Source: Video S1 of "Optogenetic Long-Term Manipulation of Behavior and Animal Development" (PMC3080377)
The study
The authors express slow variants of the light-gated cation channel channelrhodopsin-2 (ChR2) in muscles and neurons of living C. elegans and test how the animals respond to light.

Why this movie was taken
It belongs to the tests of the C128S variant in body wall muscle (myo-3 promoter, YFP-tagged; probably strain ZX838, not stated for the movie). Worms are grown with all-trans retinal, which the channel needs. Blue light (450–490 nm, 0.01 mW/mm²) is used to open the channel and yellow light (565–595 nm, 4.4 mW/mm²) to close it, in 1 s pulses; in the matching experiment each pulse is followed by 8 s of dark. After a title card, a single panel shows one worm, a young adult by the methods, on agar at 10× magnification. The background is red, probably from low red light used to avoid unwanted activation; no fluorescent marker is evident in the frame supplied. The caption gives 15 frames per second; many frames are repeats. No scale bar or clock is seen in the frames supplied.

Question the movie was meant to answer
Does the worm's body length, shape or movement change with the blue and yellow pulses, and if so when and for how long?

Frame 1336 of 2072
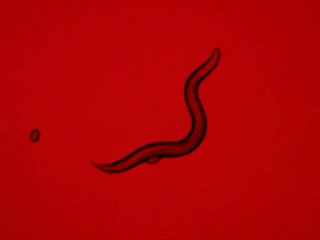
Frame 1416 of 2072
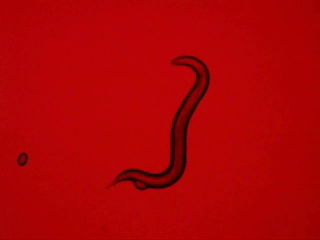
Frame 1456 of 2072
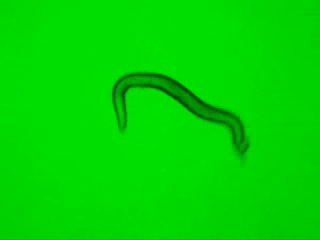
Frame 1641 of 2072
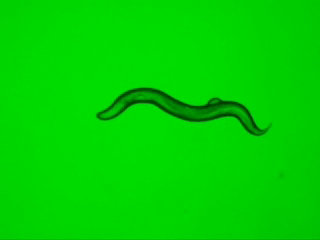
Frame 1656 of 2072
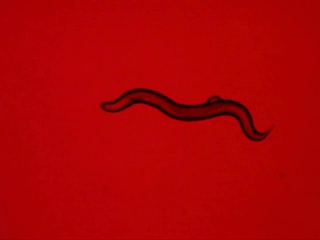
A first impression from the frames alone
A contracted trunk blocks forward waves but lets a backward wave through. In the first two holds, head bends did not spread into the shortened, locked trunk. In the third, after about 3 s of arrest, bends began at the tail and travelled headward while the body was still about 9% short (frames 1597, 1641, 1716), before the yellow label. Length also eased from about 11% to 9% short as the reversal began, which was not seen earlier. In other work, forward waves depend strongly on each segment sensing the bend of the segment ahead, whereas A-type motor neurons can generate backward rhythm locally. My guess is that a stiff, depolarised trunk breaks the forward bend-to-bend relay but leaves local backward oscillators able to modulate muscle. If so, sustained co-contraction would separate the two propagation mechanisms. Simpler explanations are stronger reversal drive, a weaker third current, or deeper starting curvature. The plate also rotated before this pulse and may have provoked the reversal.

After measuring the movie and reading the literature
A muscle-contracted worm crawled backward once
In one worm whose body muscles were held contracted by a light-opened channel, head bends failed to pass down the body in two of three holds, but in the third, at about the same shortened length, bending waves ran from tail towards head and the worm crawled backward almost half a body length.

Whether travel direction decides if a wave passes a contracted body is not tested here: it needs reversals evoked in early holds, forward attempts in late ones, and neuron ablation or muscle calcium. What follows is one worm and three holds.

The worm carries a slow channelrhodopsin in body wall muscle. Each blue pulse shortened it until yellow light about 9 s later. I traced the midline in every kept frame and mapped curvature. In 2 of 3 holds the head kept swinging, but the swings died out by about a third of the way back and trunk wave velocity was zero. The third hold also began frozen. About 2.7 s after the blue label the tail bent, and bends moved headward at about 0.065 body lengths per second. The worm really crawled: an egg beside it passed from about 90% to about 46% of body length before yellow. It was as short as in hold 2 (190.3 against 190.8 px). After yellow the reversal ran at 0.100 body lengths per second, so contraction slowed it, and during the hold the wave faded towards the head.

Some ordinary causes look weak. A dust speck was still at onset. The third contraction was not weaker by length, and in the paper's averages it is the deepest, though length is not current. Plate movement came with the earlier holds too, without a reversal.

Several measurements speak against a special backward mechanism. The only reversal fell in the last hold, at the deepest starting curvature. Curvature rose late in the film in forward crawling too (5.13, from 3.2-4.3). The hold eased to about 8% short near its end. The easing at onset is near noise. Stronger reversal drive explains the event without any difference in how waves spread (about 0.4). The reader's mechanism has outside support, since backward motor neurons oscillate even in glued worms (PMC5780044), but forward circuits also hold several rhythm generators (PMC5780042). I give it about 0.17-0.2.

Neither other movie can test it. Direct cholinergic drive locked the body in 3 of 3 holds; command interneuron drive kept waves going in a slightly shortened worm.

The source paper uses this video for length only. It notes that daylight caused contraction with uncoordinated locomotion, so movement while contracted is not wholly unexpected. I found no report of backward waves during sustained muscle channelrhodopsin contraction, within title and abstract searches.

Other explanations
1. Forward bend relay broken, local backward oscillators spared (the reader's guess): about 0.2. For: head bends continue but die by 25-35%; the wave starts at the tail; A neurons oscillate without premotor interneurons and in glued animals (PMC5780044). Against: that paper suggests A-neuron phasing may use proprioception; forward circuitry also holds several rhythm generators (PMC5780042), so forward is not purely relay; the wave was slowed and faded anteriorly, so backward spread was not spared intact.
2. Third-hold current weaker or muscle adapted: about 0.2. Against: third shortening peaked deepest (-11.5%), length matched hold 2 during the wave, and Fig. 1e (n=29) shows the third hold deepest. For: length saturates and is not current; late hold 3 eases to about -8%; amplitude rose late in the film generally; Fig. 1f shows loss of function, though over hours.
3. Deeper starting curvature: about 0.1. For: mean |K| 4.12 in early hold 3 against 2.25 and 3.41. Against: the shape stayed frozen about 2 s first.
4. Plate rotation as trigger. Possible trigger of the reversal, not a cause of breakthrough. Not sufficient: the plate also turned just before pulse 2 (frames 901-913) and moved in hold 1 (about 577-625) with no reversal wave. Two negatives do not exclude it for hold 3.
5. Viewing light: green-to-red switches came 92, 132 and 168 frames after blue; green lasted longest in hold 3 and the wave began under green. Unlikely (about 0.05): hold 2 was locked under green at the same age.
6. Editing or segmentation artefact: under 0.02.
The rest is undecided.

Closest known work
Nearest: PMC5780044 (opened, passages). A neurons are local oscillators for backward locomotion, active without premotor interneurons and in glued animals; without premotor interneurons head oscillation persists but does not spread. Same: head bends not entering the trunk, local backward rhythm. Differs: ablation, no muscle depolarisation. What is left as new: a single headward wave with backward travel during sustained whole-body muscle channelrhodopsin contraction.
PMC5780042 (opened, passages): muscle inhibition by myo-3::NpHR in moving worms; mid-body paralysis stops the tail, anterior paralysis leaves tail rhythm; summarises Wen et al. 2012 (original not opened). Differs: relaxation of a region, forward only.
PMC7986531 (opened, passages): slow forward and backward undulation persists without GABA inhibition; shrinking responses described. Differs: mutants and touch.
PMC10079764 (opened, passages): optical voltage clamp of muscle; wave direction not in the passages returned.
PMC3463556 (opened, passages): muscle contraction measured as length.
PMC6736843 (abstract only): RIS stops locomotion with maintained muscle tone.
Nothing identical found; searches match titles and abstracts only, so an unlisted report within a paper cannot be excluded.

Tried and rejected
Stage drift as the source of the wave (speck still at onset). Release of contraction before the wave (length matched to hold 2). A weaker third contraction by length, which does not settle current. Plate rotation as a sufficient trigger (also in holds 1-2, without reversal). Early yellow: relaxation to about 205 px follows only after 1753. Automatic head/tail assignment by width failed because of the egg; fixed orientation checked by eye was used. Length spikes at dark filter changes and near labels were segmentation failures; medians were used. Single-speck correction is invalid during the hold-1 rotation and is not used there.

